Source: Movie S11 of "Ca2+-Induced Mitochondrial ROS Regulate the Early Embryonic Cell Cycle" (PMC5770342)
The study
The authors use Xenopus eggs, oocytes and early embryos carrying HyPer, a fluorescent sensor of hydrogen peroxide, to ask whether reactive oxygen species (ROS) are made in early development, where they come from, and whether they matter to the early cell cycle.

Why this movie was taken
To follow the HyPer signal in finer time detail in an untreated embryo. One dividing embryo expressing HyPer is filmed after fertilization, every 30 s for 5 h according to the legend; the file has 600 frames but only about 300 are distinct. The exact time after fertilization at the start is not given. Single panel: a false-colour ratio image (YFP500/CFP430, exposures 1,000 and 500 ms), not smoothed. The colour bar runs from 3 (black, blue) through green and yellow to 4 (red, pink, white); a higher ratio reports more hydrogen peroxide, though HyPer is also sensitive to pH. No scale bar or clock is visible.

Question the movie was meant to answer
How does the HyPer ratio behave over time and across the embryo during the early cell divisions?

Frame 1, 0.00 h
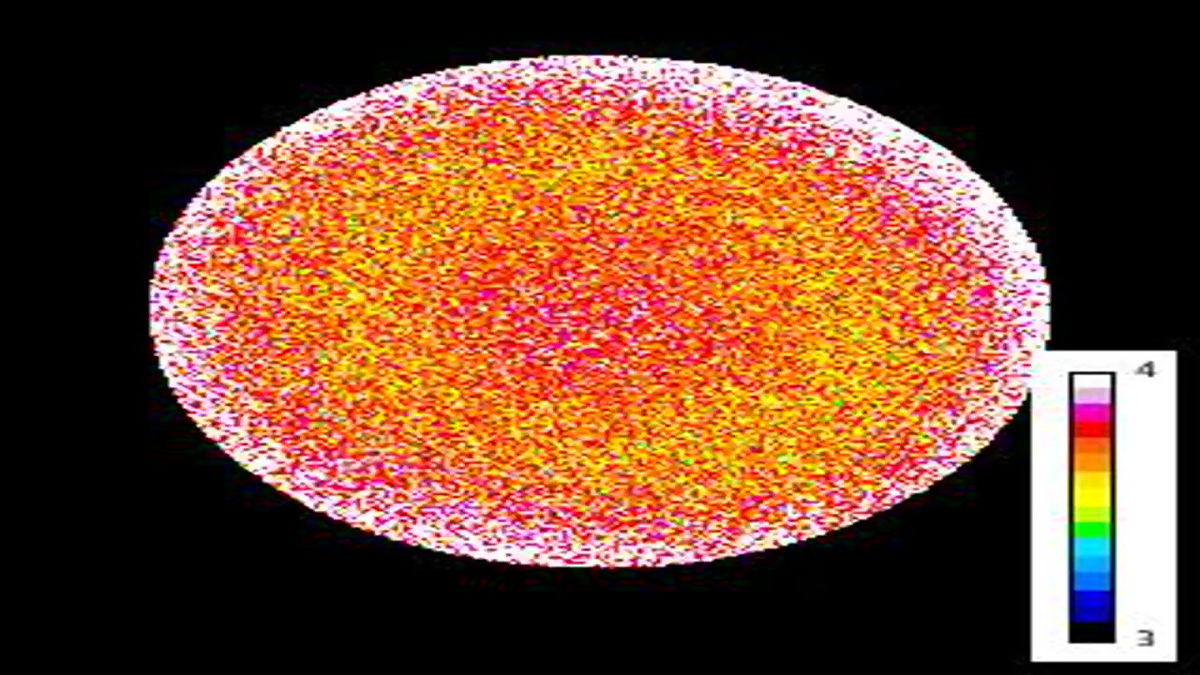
The embryo is a fertilised Xenopus egg, a very large cell stocked with yolk, mitochondria, and maternal mRNA and protein. In this species the first division normally comes about 90 minutes after fertilisation. Rapid, nearly synchronous cleavages then follow roughly every half hour, driven by cyclin B–Cdk1 oscillations with little growth or new transcription. HyPer couples a circularly permuted YFP to the peroxide-sensing domain of bacterial OxyR. Peroxide oxidises two of its cysteines and raises the ratio, while cellular reductants reverse this, so the signal reports the balance between production and removal. Maternal mitochondria and membrane NADPH oxidases are plausible sources. The movie asks whether that balance stays steady, drifts or follows the divisions, and whether it differs between regions.

The embryo probably is still one cell, since no cleavage furrow crosses the visible surface, although a furrow on the hidden side cannot be excluded. Its HyPer is already well up the displayed range, around 3.6–3.8 over most of the surface and slightly higher near the middle. That fits an oxidised sensor after fertilisation, but an alkaline cytoplasm could contribute, and one frame shows no rise. The rim reaches about 4, perhaps from cortical peroxide, but weak fluorescence at the curved edge could also inflate the ratio.

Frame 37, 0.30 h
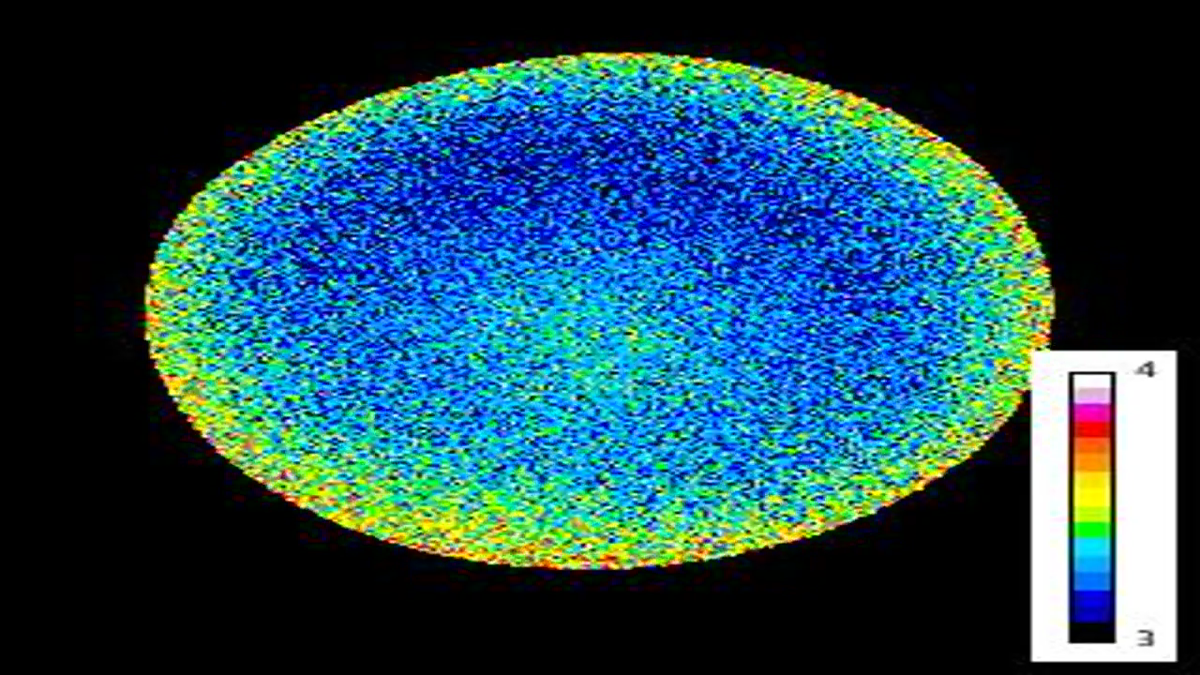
The embryo's HyPer shifts toward its reduced form, so peroxide removal is probably outpacing production, with thioredoxin and glutathione systems re-reducing the sensor. Over 18 minutes most of the surface falls from about 3.7 to about 3.2. The ratio drops sharply in the first three minutes, nearly levels off, then falls again from about 0.15 h. The abrupt first step could be partly illumination settling.

The second fall is more likely biological because it has a direction: it begins in one sector near the margin and extends across the embryo, leaving the centre and the opposite margin higher for longer. A cytoplasmic state spreading through this huge cell, perhaps linked to its Cdk1 cycle, could do this, but one decline cannot establish an oscillation. Local acidification would also lower HyPer. The rim falls too yet stays above the interior, so its excess may still be an edge effect. No furrow is visible, so visible cleavage is not needed for this drop.

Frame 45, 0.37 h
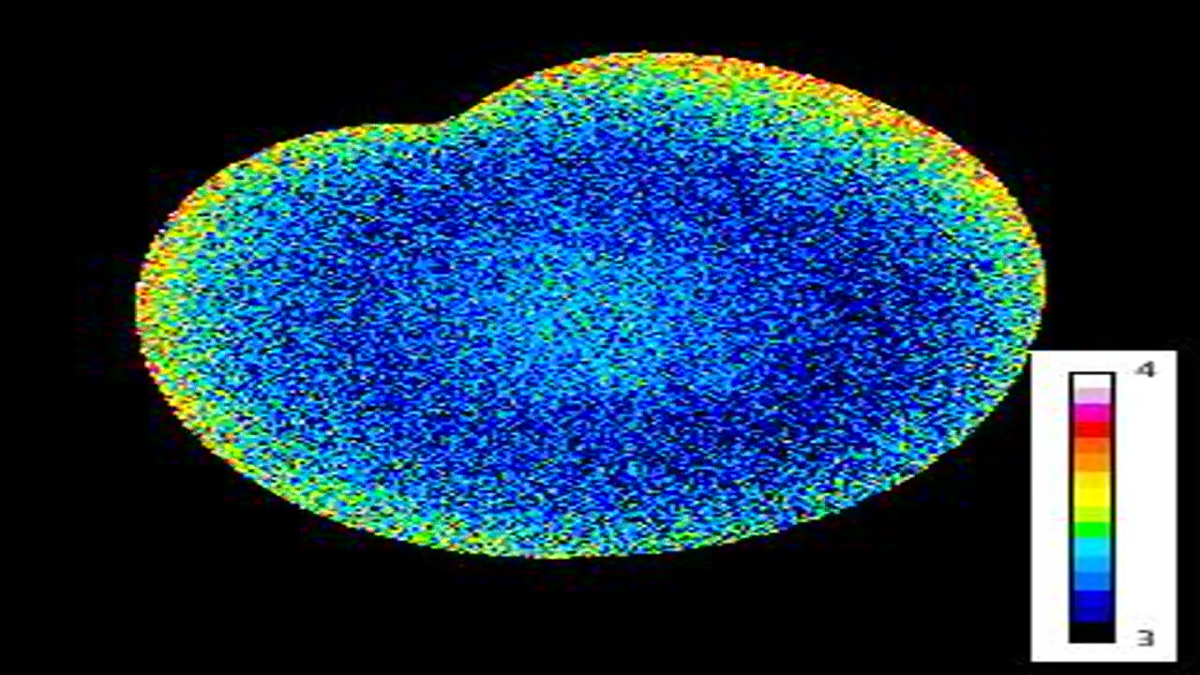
The embryo begins cytokinesis, probably its first cleavage. The margin flattens on one side at about 0.33 h, notches by 0.36 h and deepens by 0.37 h, as expected for an actomyosin furrow assembling after Cdk1 activity falls. *Xenopus* furrows normally start at the animal pole, so this side is probably animal.

The embryo's HyPer fall began in this same sector and now reaches the opposite margin, where the high band fades, while the centre stays slightly higher. The low state therefore probably crosses from animal to vegetal, as mitotic waves do in these eggs. Because the fall precedes the notch, furrowing cannot have started it; an upstream cell-cycle change could drive both, through peroxide balance or pH.

HyPer now rises along the margins flanking the notch, most clearly on one shoulder, while the opposite rim falls. A fixed edge artefact cannot explain these opposite changes, although the changing curvature could contribute. It may be the start of recovery.

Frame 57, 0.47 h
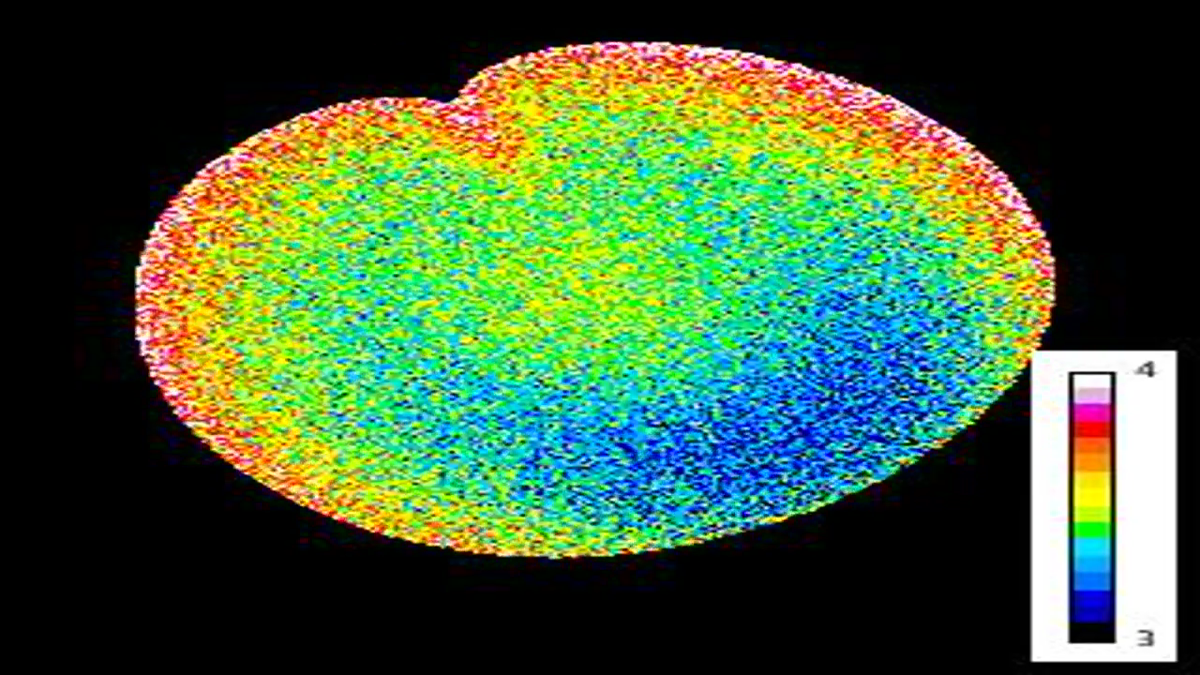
The embryo's HyPer recovers as the furrow ingresses, completing a fall and rise around this division. The interior climbs from about 3.2 to 3.4–3.5 in six minutes, mostly after 0.40 h. The furrow side, centre and one flank rise first, while the far sector, last to fall, stays near 3.2 and has only begun to lift. Recovery thus broadly follows the fall's path, supporting a travelling cell-cycle state, perhaps Cdk1 inactivation relaxing mitotic control of mitochondria. One cycle still does not establish a rhythm.

From about 0.42 h, a band of high HyPer also extends inward along the furrow. *Xenopus* furrows insert new membrane here, so local peroxide production is possible, but folding or unpigmented surface could alter the ratio. The notch precedes most of the interior rise, so furrowing does not need a whole-cell recovery. The rim beside it, however, reached its low at about 0.30–0.32 h, just before the notch, so a local turn in the cell cycle may start both. pH remains a rival: frog eggs show small cell-cycle pH oscillations, and HyPer is sensitive enough for these to contribute.

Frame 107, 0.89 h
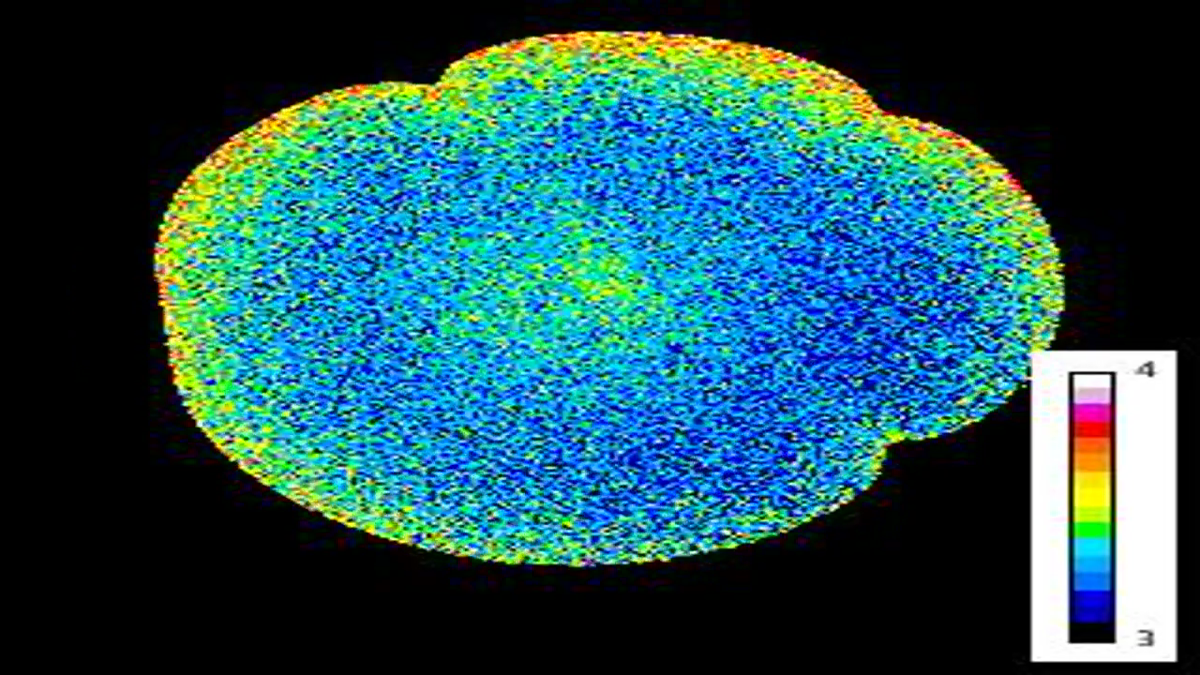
The embryo's HyPer completes its recovery and enters a second fall, so this now looks like an oscillation tied to the division cycle. The interior peaks near 3.6 around 0.54–0.61 h, drops mostly between 0.61 and 0.82 h, and ends near 3.2. The next furrow indents the animal-side margin by 0.89 h, about 32 minutes after the first, a typical *Xenopus* cleavage interval. HyPer again falls before furrowing.

The opposite margin notches by 0.61 h, once its late sector has recovered; this is probably the first furrow reaching the vegetal side, not a new division. The second trough is deepest near the animal side at 0.82 h, then shifts away as that margin begins to rise, repeating the earlier direction. Cdk1 waves could set this timing through mitochondrial peroxide or pH; HyPer alone cannot separate them.

The furrow band fades with the interior, so new membrane does not hold the ratio high. The centre stays slightly higher throughout, perhaps a fixed regional or optical offset.

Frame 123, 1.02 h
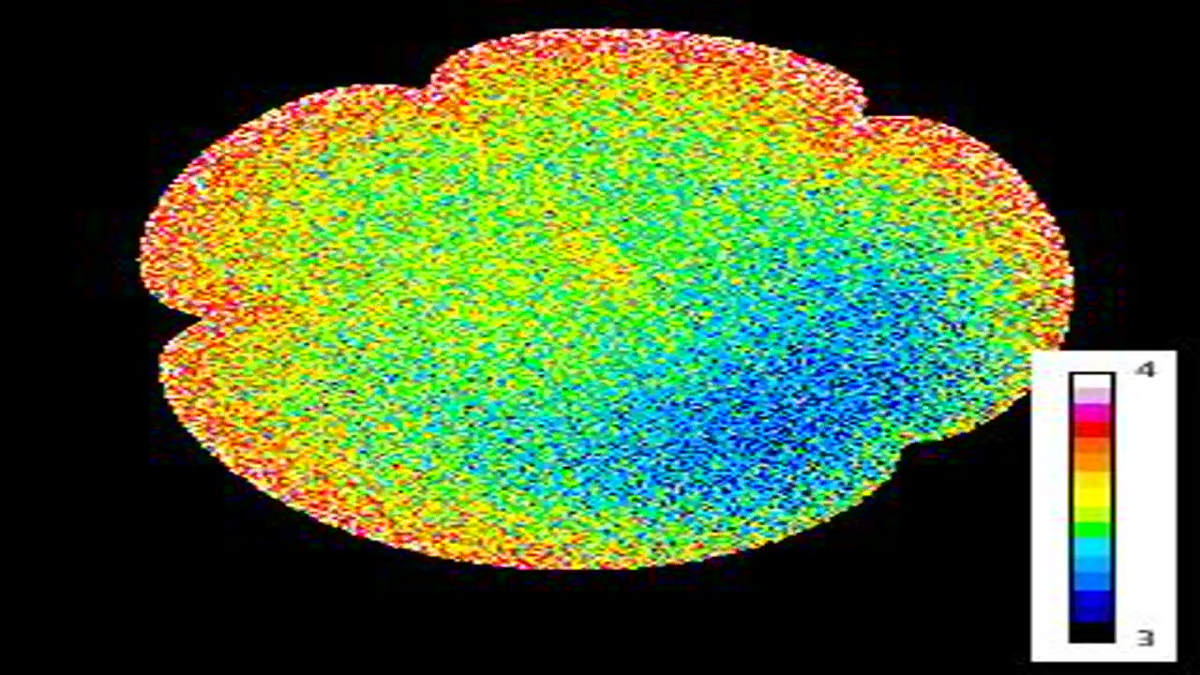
The embryo repeats its recovery as the second cleavage proceeds, strengthening the case for a HyPer cycle locked to division. Much of the interior climbs from about 3.2 to 3.5 in eight minutes. The animal-side margin leads, while the last low zone contracts toward the vegetal-side notch and remains near 3.2, so the cell-cycle state again appears to sweep from animal to vegetal.

A new furrow notches another flank by 0.91 h and deepens steadily. With the furrow already present at 0.89 h, it flanks what is probably the first cleavage plane, so the sister blastomeres are probably dividing within minutes of each other. The recovery gradient spans both without an obvious step, suggesting that the sisters keep a shared animal–vegetal timing.

HyPer also rises around the new notch, but nearby unfurrowed margins rise too. Furrow membrane is therefore unlikely to drive the global recovery; Cdk1 inactivation acting on peroxide balance or pH remains more plausible.

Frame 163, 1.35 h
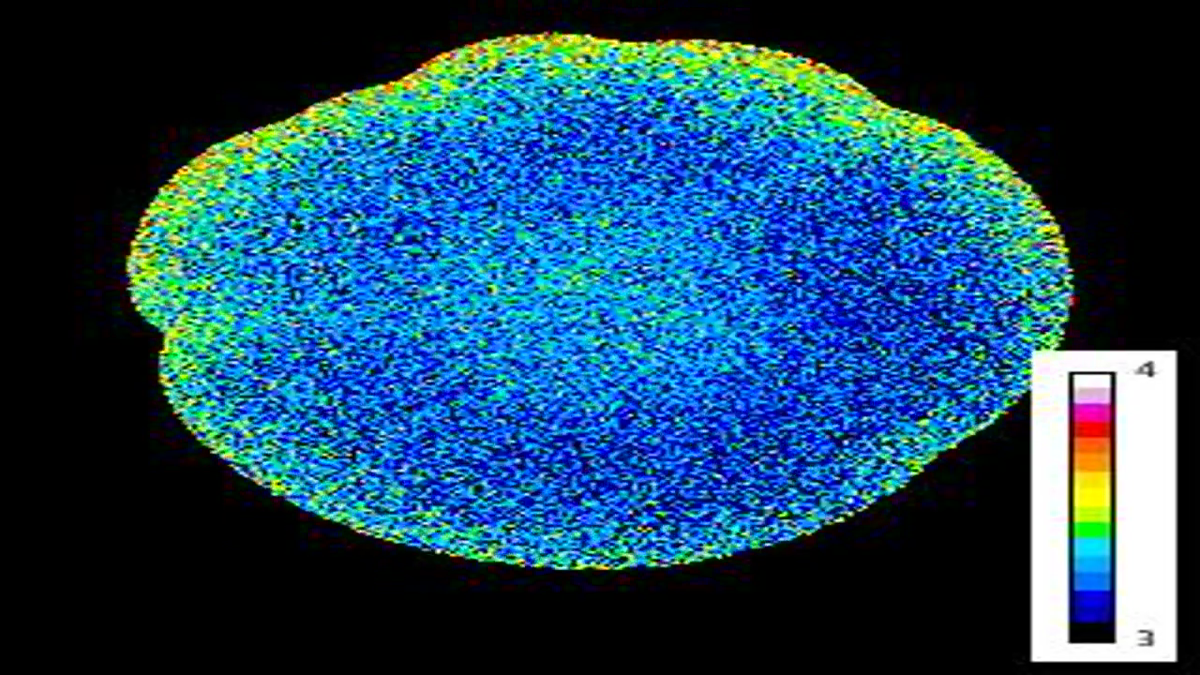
The embryo enters a third HyPer fall on schedule, which strengthens the case for an oscillation paced by the cleavage cycle. The ratio peaks near 3.5 around 1.08 h, falls mostly between 1.13 and 1.30 h, and ends near 3.2. The trough comes about 29 minutes after the previous one. The embryo keeps this rhythm with several blastomeres, so cytoplasm divided by membranes still cycles almost together.

By 1.13 h the animal side is already falling while the last vegetal zone is still recovering, so the regions differ in phase. The low state then spreads through the flanks, and by 1.35 h the animal-side rim is rising again. This repeated order fits animal–vegetal Cdk1 timing, although each region could also keep its own clock.

Older notches become shallower, probably as blastomeres relax and press together. A faint new dip in the animal margin at 1.35 h may begin the next furrow. This peak is a little lower than the previous one, about 3.48 against 3.55; fewer oxidised sensors or an unfinished optical drift could explain it, and two peaks do not make a trend.

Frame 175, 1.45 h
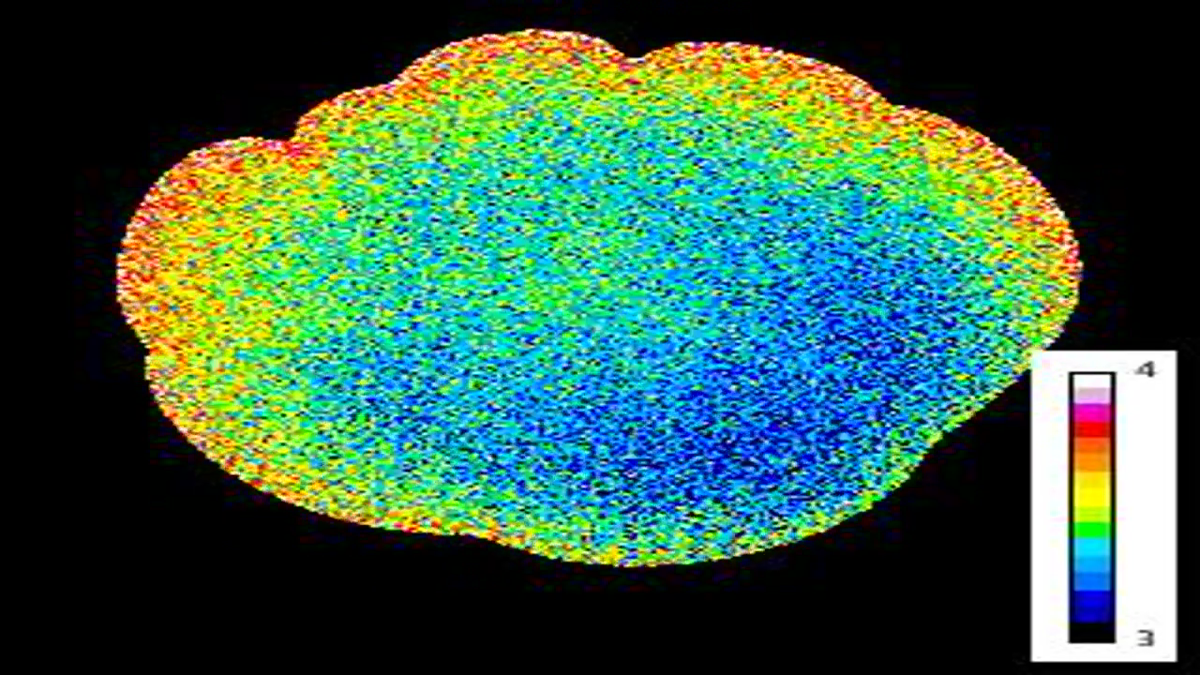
The embryo begins its third HyPer recovery as several blastomeres cleave, again linking the rise to mitotic exit. The faint animal-margin dip at 1.35 h proves to be a real furrow, deepening by 1.39 h while another notch sharpens on the neighbouring shoulder. A further notch appears on a later-recovering flank by 1.45 h, so furrow timing broadly follows HyPer timing.

The animal-side rim leads, and elevated HyPer spreads inward until that half reads about 3.4–3.6. The remaining low zone contracts toward the vegetal side, still near 3.2. Across an older animal-side notch, one blastomere rises slightly before its neighbour, which then catches up; this may reflect small differences between their clocks within the shared gradient.

The high band covers whole outer blastomere regions, not just notches, so furrow membrane alone cannot explain it. Cdk1 inactivation probably shifts peroxide balance or pH regionally. This strong rise also shows that bleaching has not abolished the sensor's response.

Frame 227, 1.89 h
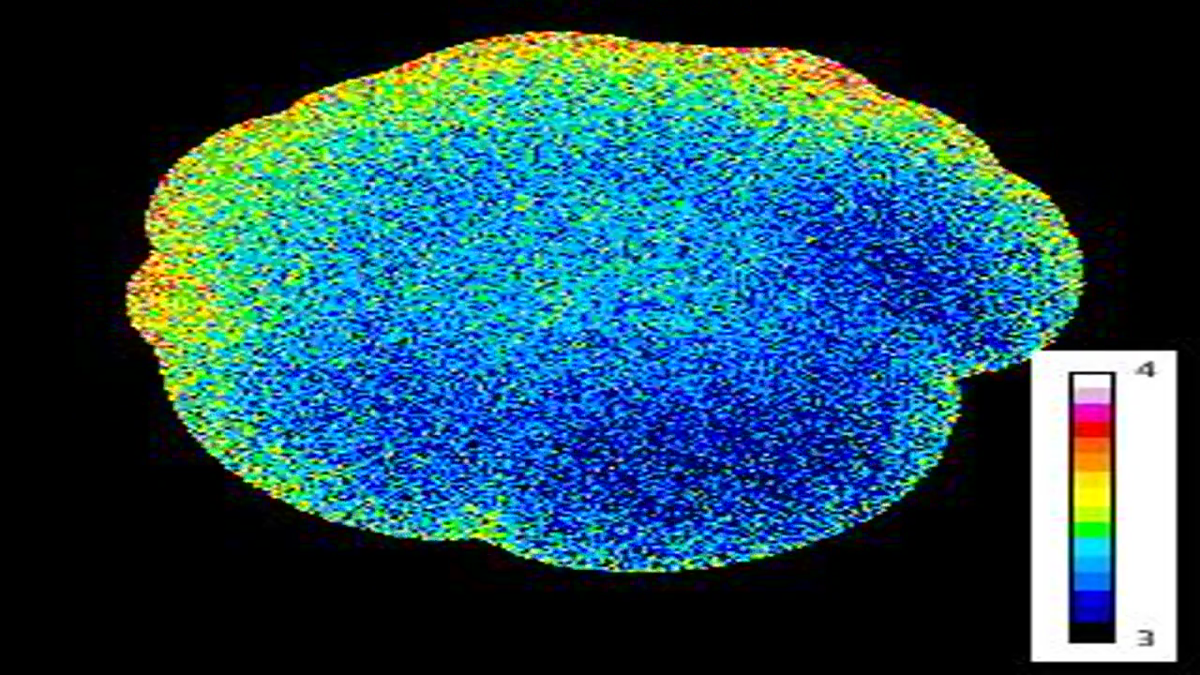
The embryo completes its third recovery and enters a fourth HyPer fall, keeping its roughly 30-minute rhythm. The interior peaks near 3.5 around 1.60 h, level with the previous peak, so only the first peak stood out and no progressive decline follows. It then falls mainly between 1.67 and 1.81 h, to about 3.1–3.2. By 1.89 h the animal-side rim is rising and new furrows indent the margin, again matching the order expected at mitotic exit.

Two vegetal-side furrows deepen by 1.60 h as that late region recovers, isolating a bulging blastomere. This blastomere rises less than its neighbours, to about 3.4, and falls while the centre stays higher, so the decline is no longer a simple animal-to-vegetal sweep. Its membranes may now let it keep a partly separate clock, though yolk or optics could lower its signal. Recovery still starts on the animal side.

The deep furrows stay bright briefly as the interior falls, then fade by 1.81 h. Local peroxide may therefore add a small signal there, but peroxide balance or pH probably cycles throughout the cytoplasm.

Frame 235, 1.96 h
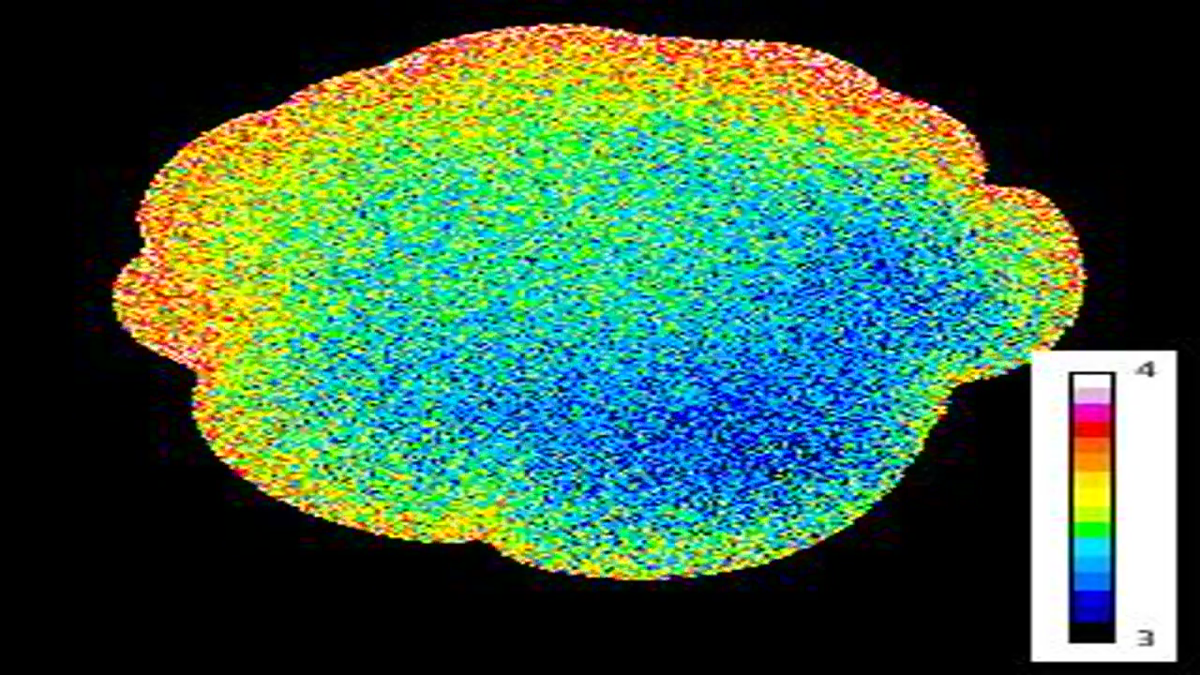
The embryo begins its fourth HyPer recovery while a new round of cleavage is under way, so the link between rising ratio and mitotic exit holds again. In about four minutes the animal-side rim climbs to roughly 3.7–3.8 and the centre from about 3.26 to 3.34. Two furrows deepen together: one sharpens beside a flank blastomere from about 1.90 h, and another sets off a small blastomere on the opposite flank. Both blastomeres rise as they are cut out.

The low zone shrinks to the vegetal-side interior, near 3.2, and even there it is lifting. It closes from the centre and also from the vegetal-side rim, which rises before the cytoplasm inward of it, so a single sweep from one margin to the other does not fully describe it. *Xenopus* embryos are opaque, limiting light imaging to the surface (PMC11457516), so this late cytoplasm is probably surface facing the viewer rather than deep cytoplasm. The first two cleavages entered from four points around the margin, which suggests a tilted view toward the vegetal half. The late zone would then be near the vegetal pole, with every margin closer to the animal half. Edge optics could exaggerate the difference. No sharp step crosses the older vegetal furrows, so these blastomeres probably remain closely timed. Peroxide and pH remain unseparated.

